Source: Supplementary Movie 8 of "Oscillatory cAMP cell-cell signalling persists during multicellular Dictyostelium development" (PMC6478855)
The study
The authors express an Epac1-based FRET sensor for cAMP in the social amoeba Dictyostelium discoideum. Starving single cells of this species gather by chemotaxis to cAMP into multicellular aggregates. The authors use the sensor to follow intracellular cAMP at different stages of development, in normal and mutant strains.

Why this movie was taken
It looks at cAMP signalling over time in cells during aggregation. The strain is not stated for this movie; no mutant is named, so it is probably the normal strain Ax2 carrying the sensor. It is a single grey panel, most likely the ratio of the two sensor emission channels (465/525 nm); if so, brighter means a higher ratio and more cAMP inside the cells. Areas without cells give a noisy grey background. Frames are 30 s apart, 250 frames, about 125 min in total, 10x magnification. There is no printed clock or scale bar.

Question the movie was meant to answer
How does the cAMP signal behave in space and time within groups of aggregating cells, and does its pattern or timing stay the same or differ over the recording?

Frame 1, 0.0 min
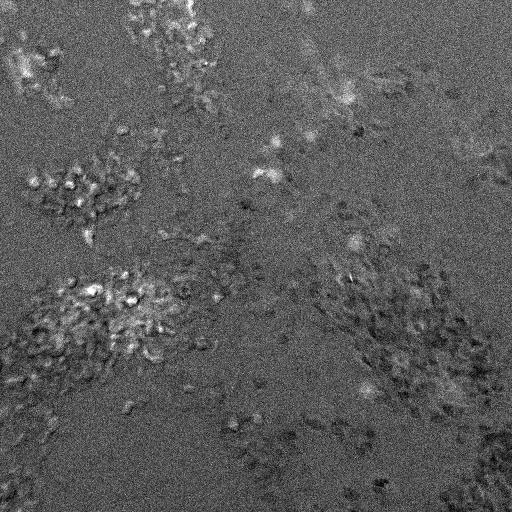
Starving Dictyostelium cells are gathering here by relaying cAMP to one another. From other work, extracellular cAMP binds the receptor cAR1, which triggers chemotaxis and activates adenylyl cyclase A; the new cAMP is secreted and excites the next cells. Receptor adaptation then shuts synthesis down while phosphodiesterases clear cAMP inside and outside, so each cell pulses every several minutes and waves cross the population. The Epac1 sensor changes conformation when it binds cAMP, so it reports this internal rise and fall, assuming brighter means a higher ratio. The movie asks whether such waves persist, change rhythm or fade as groups mature.

The population is already partly collected: loose, irregular groups of many cells are separated by nearly empty ground with a few single cells, and no compact mound or tip is evident. The groups differ in signal. Several contain many high-ratio cells, whereas a large, loose group across the gap reads mostly at or below background. They may be in different phases of the cAMP cycle, but uneven sensor expression or illumination could also produce this. In the close-up, bright cells lie beside dark ones; paired light and dark cell edges may be channel misalignment rather than cAMP gradients. A single frame cannot establish a wave; repeated, travelling brightening would.

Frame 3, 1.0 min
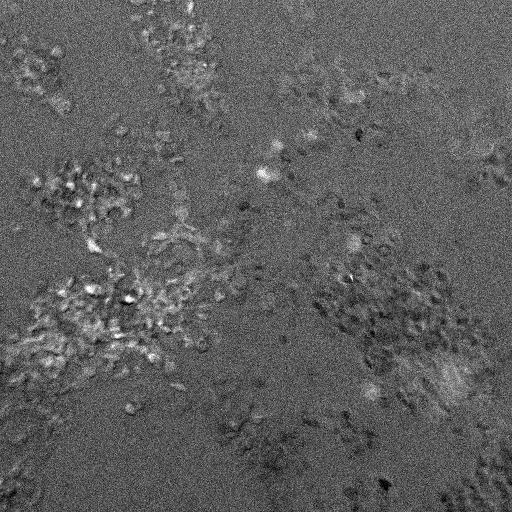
A cAMP relay wave is probably spreading outward through the large group on the left. Raised sensor ratio was concentrated in its middle at first. Over the minute it appears in cells at the far flank and in the loose, stream-like cells between this group and its neighbours, while part of the interior dims. The signal advances by several cell lengths, but recognisable bright cells inside the group barely shift. This suggests successive cells switching on adenylyl cyclase, with adaptation and phosphodiesterase activity behind the front, rather than cells carrying a fixed signal outward.

The groups are not in step: the small group at the upper left and the patch at the upper right lose signal, whereas one edge of the dark group across the gap brightens. Uneven expression alone therefore cannot explain the differences noted earlier, although most of that dark group stays low. A few cells stay bright throughout, perhaps from sensor level or poor health. A rhythm still needs a repeat.

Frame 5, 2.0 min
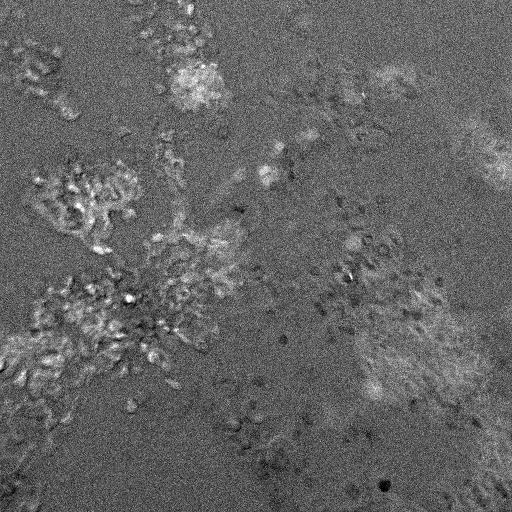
The large dark group across the gap is now firing. High sensor ratio began at its outer flank and sweeps inward over the minute, crossing several cell lengths until most of the group is bright. The cells on the side facing the gap are still low. That is faster than these cells crawl, so a relay is more likely than migration: secreted cAMP excites each neighbour in turn through cAR1. Its low reading earlier was therefore mostly the resting phase, not weak expression.

The large group on the left shows the complementary phase. Its centre keeps dimming while signal persists on opposite flanks and strengthens on the one facing the gap. An outward wave leaving adapted cells behind would do this. The resting zone is also shifting clockwise around the centre, over its top and toward the gap, so the wave may be curling rather than spreading evenly. A compact cluster near the top and the group at the far right edge also brighten, whereas the group low in the middle stays dark. The groups may thus have separate pacemakers, or one wave may reach them at different times.

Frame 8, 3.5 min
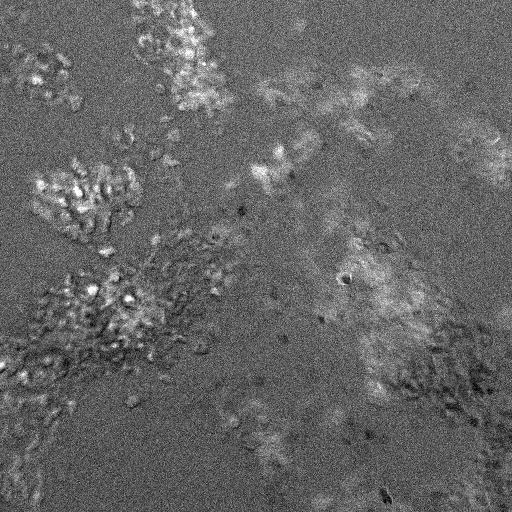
The large left group is firing again, probably because its cAMP wave is curling back into the core. The dark core regains signal around and beside the two persistently bright cells, first on one side and then across it, roughly three minutes after it was last high, while the stream toward the gap and the far flank fall low. Over these minutes the resting sector has travelled clockwise around a core beside one of those bright cells, from the far-flank side over the top to the gap-facing side and then underneath, about three quarters of a turn. Core cells have apparently recovered from adaptation before the outgoing wave has fully faded, so the front can re-enter them. A rotating wave explains this order better than a pacemaker, which should light the core from its centre, but one full turn is still needed.

The group across the gap shows a complete wave with a front and a back: cells on the gap-facing side now fire, while those on the outer flank, which fired first, have gone dark. Activation followed by adaptation and cAMP breakdown fits that order. The low middle group has also fired, so it was resting rather than silent. In the top cluster, signal spreads away from its compact end into the looser cells, whereas the neighbouring left group stays a mosaic of high cells.

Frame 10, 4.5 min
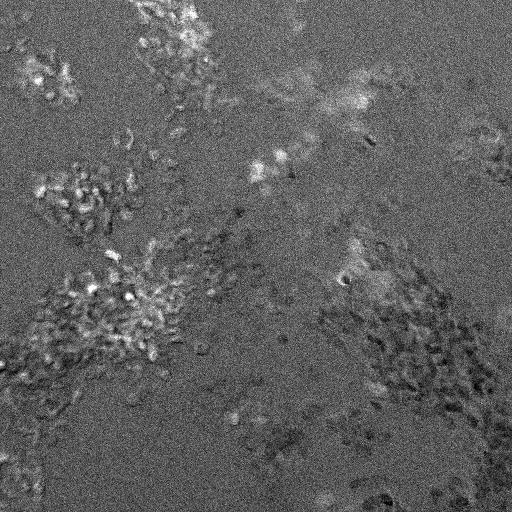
The group across the gap is shutting off its cAMP pulse, with the back of the wave following the path the front took. The low-ratio zone grows from the outer flank toward the gap and the group's narrow upper end, and within a minute only cells at that end and a small spot on the lower edge stay high. Those last cells were also among the last to fire, so each cell seems to adapt and degrade its cAMP on its own timer, set by when it was excited. The low middle group and the far right group have largely gone dark too.

The wave in the large left group has now completed a clockwise turn around its core, in about 4 minutes. Raised ratio leads toward the gap-facing side and partly toward the far flank, while the stream beyond is still low, probably still recovering. The repeat makes a rotating wave more likely than a pacemaker: the front returns to cells just as they recover, so the circuit can re-excite itself. The top cluster's looser end fades while its compact end stays high.

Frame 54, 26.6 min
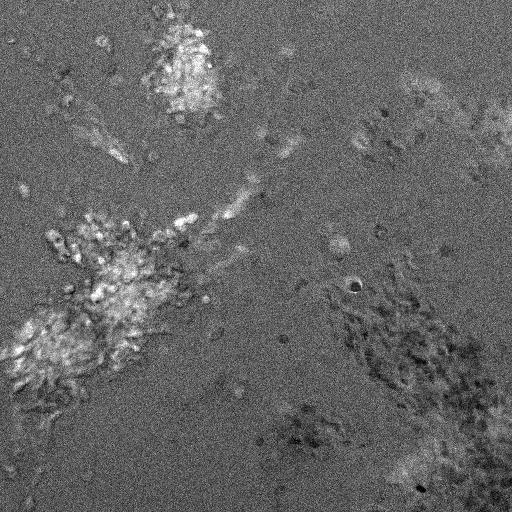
The cAMP relay has kept cycling while the aggregates consolidated. The large left group and its upper neighbour have fused into one body, the top cluster has tightened, and loose cells have lined up into streams, one joining the fused body from the gap side. This fits chemotaxis accumulating over repeated pulses, with cells drawn toward the source while the cAMP wave travels away from it.

In the left body, rotating waves rather than a pacemaker set the rhythm. The clockwise turning near the gap-facing side went on until about 15 min, while a second, counterclockwise circuit became clear around a core nearer the far flank after about 8 min. Such opposed partners are what a broken wave leaves, since its two free ends curl in opposite senses. The counterclockwise circuit has since taken over and now turns about every 3.4 minutes, sending raised ratio from the middle into the upper lobe and then the gap-facing stream.

The group across the gap is still loose and now resting. It cycles more slowly, about every 5 minutes. Its latest pulse began at the outer flank and, almost together, in a patch inside the group, lit nearly all of it, then shut off from the outer flank first. Its wave seems broader, perhaps because the fronts are more widely spaced there. The top and far right groups also fire about every 5 minutes.

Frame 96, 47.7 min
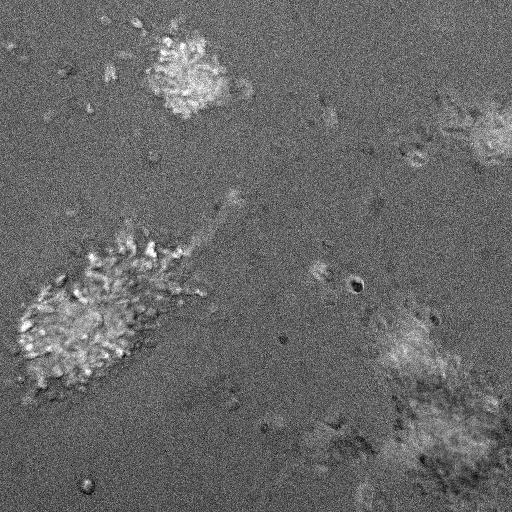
The group across the gap has switched to a faster relay because a rotating cAMP wave has replaced its broad sweeps. At 26.6 min almost the whole group rested together about every 5 minutes. Soon afterwards the resting zone began to circle clockwise around a core in the lower part, and each cycle shortened to about 3.5 minutes. Near 40 min, within a cycle or two, it dropped to about 2 to 2.5 minutes, though unevenly. High-ratio cells at both ends are now separated by a resting band that leaves the core and travels toward the narrow upper end, so the wave spacing has closed up. A rotating front re-excites cells as soon as they recover, which would set such a pace; in other work spirals outpace the slower concentric waves and their turning quickens as relay improves (PMC3861886, PMC10027319). Resting cells also look less dark, perhaps because cAMP no longer falls fully between pulses.

The groups keep separate rhythms: the top cluster rises and falls almost as one unit about every 5 minutes, and the far right group takes 5.5 to 6 minutes to fire again. Meanwhile the left body has drawn in its lobes and become a compact oval with shortened streams. Its counterclockwise wave still turns, quickening to under 3 minutes near 40 min and then returning to about 3.5, but its contrast has fallen, so its mosaic looks mostly high and the fronts are hard to follow.

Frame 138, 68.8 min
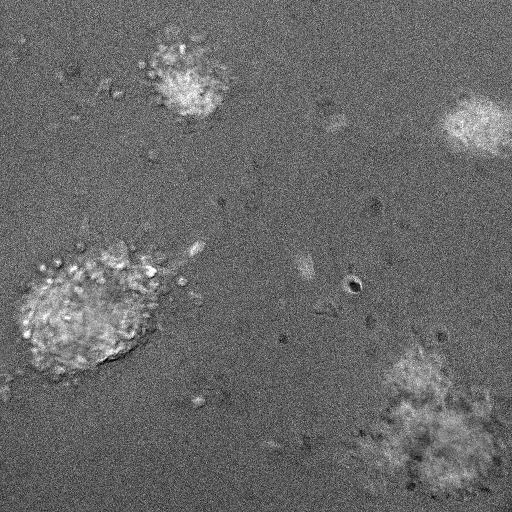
The top cluster has abruptly left its 5-minute pulse for a faster, circling cAMP wave. It fired as one unit until about 58 min. From about 62 min its rests come roughly every 2 to 2.5 minutes and pass clockwise around it, so now its upper side rests while its lower side stays high. Some dips still involve the whole cluster. The front probably broke and curled, as re-entry explains both the faster rhythm and the loss of unison.

The aggregates have become mounds meanwhile. The left body has a rounder, smoother border and only a stub of stream, and the far right group has pulled its ragged cells into a compact mass. The low middle group has largely gone, probably recruited into the group across the gap.

In the left mound, between about 60 and 68 min, cells fired weakly about every 1.5 minutes. The pattern fits two wave arms sharing one counterclockwise turn of about 3 minutes; multi-armed spirals are known from other aggregates (PMC10027319). In the group across the gap, a resting band still leaves the lower core and reaches the narrow upper end in about 1.5 minutes. Its clockwise circuit still turns in about 2 minutes, while a deeper rest involving most of the group returns every 4 to 5 minutes.

The far right mound still swings strongly as a whole, going dark for about two minutes in a cycle of about 5 minutes.

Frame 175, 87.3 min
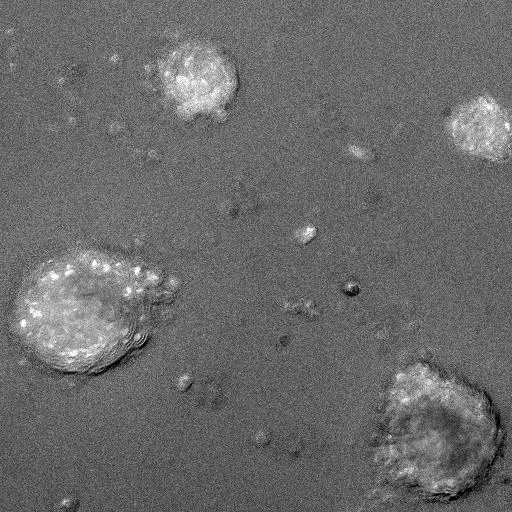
The left mound has returned to a strong single rotating cAMP wave. After the weak, rapid phase near 65 min, one low-ratio sector again circles counterclockwise through its cells, from the gap-facing side over the top, down the far flank, along the bottom and back. This is the sense in which the same group turned while it was still loose. A turn now takes about 3 minutes. Bright cells near the rim barely move as it passes, so a phase of the relay is circling, not the cells. Each sector probably recovers from adaptation just as the front returns, so the wave re-excites itself without a pacemaker.

The group across the gap has pulled its scattered cells into a rounded mound. Its high-ratio core and the resting band around it are parts of a clockwise rotating wave that turns about every 2 to 2.2 minutes. The top mound also keeps a clockwise wave, about every 2.5 to 3 minutes. The far right mound has changed most: its strong pulses every 4 to 5 minutes fade after about 81 min, leaving a mostly high mound with faint ripples close to a minute apart. Frames 30 s apart barely sample so fast a rhythm, so its pattern is uncertain.

All outlines sharpen in one 30 s step near 84 min, probably from refocusing, so I would not read this as sudden compaction or compare ratios across it.

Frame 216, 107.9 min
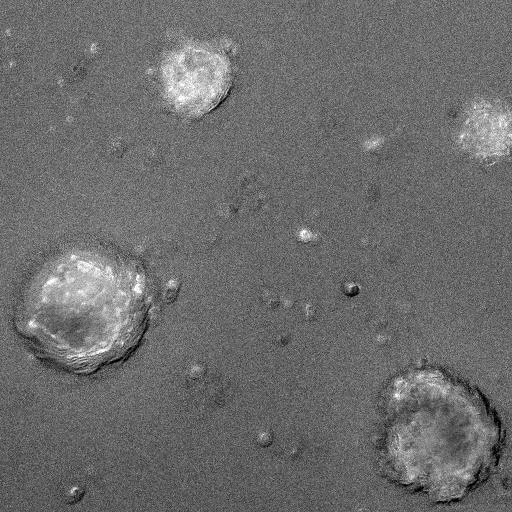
All four mounds now sustain rotating cAMP waves, each with its own direction and tempo. In the left mound the resting sector still circles counterclockwise, but a turn takes about 3.3 minutes instead of 3. The mound has not grown, so its cells probably recover from adaptation more slowly, or relay cAMP less quickly, or the wave's path around its core has lengthened. In the mound across the gap, the low-ratio zone passes from the bottom up the gap-facing side, over the top and down the far side about every 2.5 minutes: clockwise, and also slightly slower than before.

The smaller mounds look mostly high but are cycling. The top mound turns clockwise in about 2.5 minutes. In the far right mound a narrow resting sector circles counterclockwise in about 1.4 minutes, so the rapid ripples there were probably an early form of this circuit; an occasional dip of the whole mound, every 4 to 5 minutes, is superimposed. It is the fastest circuit of all, in what appears to be the smallest mound, though part of it lies outside the view.

Opposite directions and unequal periods argue for local, self-sustaining circuits rather than one shared pacemaker.

The left mound has absorbed most of its stream stub, and its neighbour has rounded further. No tip is evident yet.

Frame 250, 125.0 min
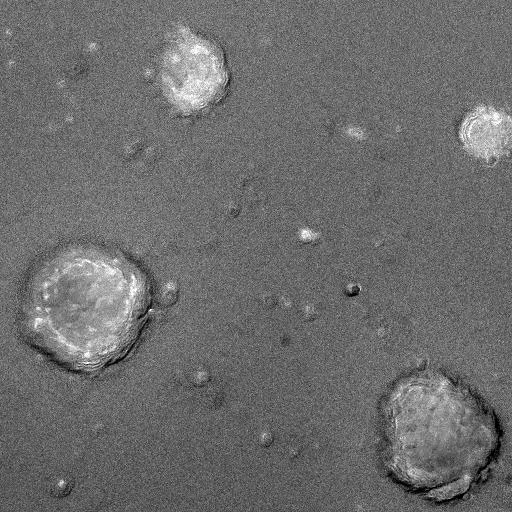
All four mounds keep their rotating cAMP waves to the end, so each circuit is self-sustaining. In the left mound the resting sector runs from the top down the far flank, along the bottom and up the gap-facing side, again counterclockwise, now in about 3.6 minutes. It circles inside a ring of steadily bright cells that barely move within a turn; these may contain more sensor or cAMP, though mound thickness could contribute.

The mound across the gap still cycles clockwise, its resting zone crossing from the gap-facing side over the top to the far side, but each cycle now takes about 2.9 minutes instead of 2.5. The top mound turns clockwise in about 2.6 minutes. The far right mound turns counterclockwise in about 1.6 minutes, with deeper rests of the whole mound every 4 to 5 minutes. Slowing is clear in the left, across-gap and far right mounds, whereas the top mound has changed little. Slower recovery from adaptation or a longer path could explain it.

The mound across the gap has a smoother border, with cells lying along the lower edge, and the far right mound has compacted. The top mound has a small upper projection, possibly an early tip, but straggling cells are equally plausible. Across the recording, relay persists while slow pulses of whole groups give way to faster local rotation, which the left group showed from the start.

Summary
Starving Dictyostelium cells relay cAMP: each cell senses neighbours' cAMP, makes and secretes more, then adapts while phosphodiesterases clear it. Assuming a brighter ratio means more internal cAMP, loose groups fired out of phase at first. Between 1 and 4.5 min a broad wave crossed the group across the gap, while the left group's wave turned clockwise around a core in about 4 minutes. By 26.6 min, groups had fused and cells had lined up into streams, and a counterclockwise circuit had taken over the left body, about every 3.4 minutes. The other groups still pulsed about every 5 minutes. Each then quickened: the group across the gap began rotating soon after 26.6 min and reached 2 to 2.5 minutes near 40 min, the top cluster switched at about 58 to 62 min, and the far right mound lost its slow pulse after about 81 min. Groups rounded into mounds from about 69 min. By 107.9 min all four mounds held rotating waves, two counterclockwise and two clockwise, until 125 min. No definite tip formed.

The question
The movie answers this clearly for pattern and timing, less so for cause. cAMP signalling persists throughout, but neither pattern nor rhythm stays the same. Three groups pass from pulses about 5 minutes apart, sweeping or lighting the whole group, to a local rotating wave with a period of about 1.2 to 2.5 minutes. The switch is abrupt, within a few cycles, and comes at a different time in each group, so no shared clock or event sets it. The left group is the exception: it rotates from the start at about 3 to 4 minutes, with a brief, weak phase of firing every 1.5 minutes near 60 to 68 min, probably from two wave arms. After switching, most circuits slow again gradually. In other work, loose mounds show rotating waves about every 2.5 minutes after aggregation periods of 5 to 6 minutes (PMC6345914). The step near 84 min is probably refocusing, so ratio amplitudes cannot be compared across it, and the strain remains unstated.

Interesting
Faster signalling arrives with rotation. In the group across the gap and the top cluster, the period shortens as a circling core appears. A front that re-enters its own path fires cells as soon as they recover, so the circuit may cause the speed; cells that recover faster could instead allow the circuit to form. I am sure of the association, not its direction. Breaking waves by local light-driven cAMP synthesis in slow groups would test it.

Smaller mounds turn faster at the end: about 1.6 minutes in the far right mound and 2.6 in the top, against 2.9 across the gap and 3.6 on the left. A shorter path around the core could explain this, but four mounds, one cut by the edge of the view, are few. Frames 30 s apart also barely resolve the fastest one. Mounds of controlled size, imaged every few seconds, would test it.

Steadily bright cells form a ring inside the left mound by 125 min. They could be an emerging cell type with higher cAMP, or simply brighter or thicker material. The ring is clear, its meaning uncertain. A cAMP-insensitive sensor, confocal imaging and prestalk or prespore markers would help.

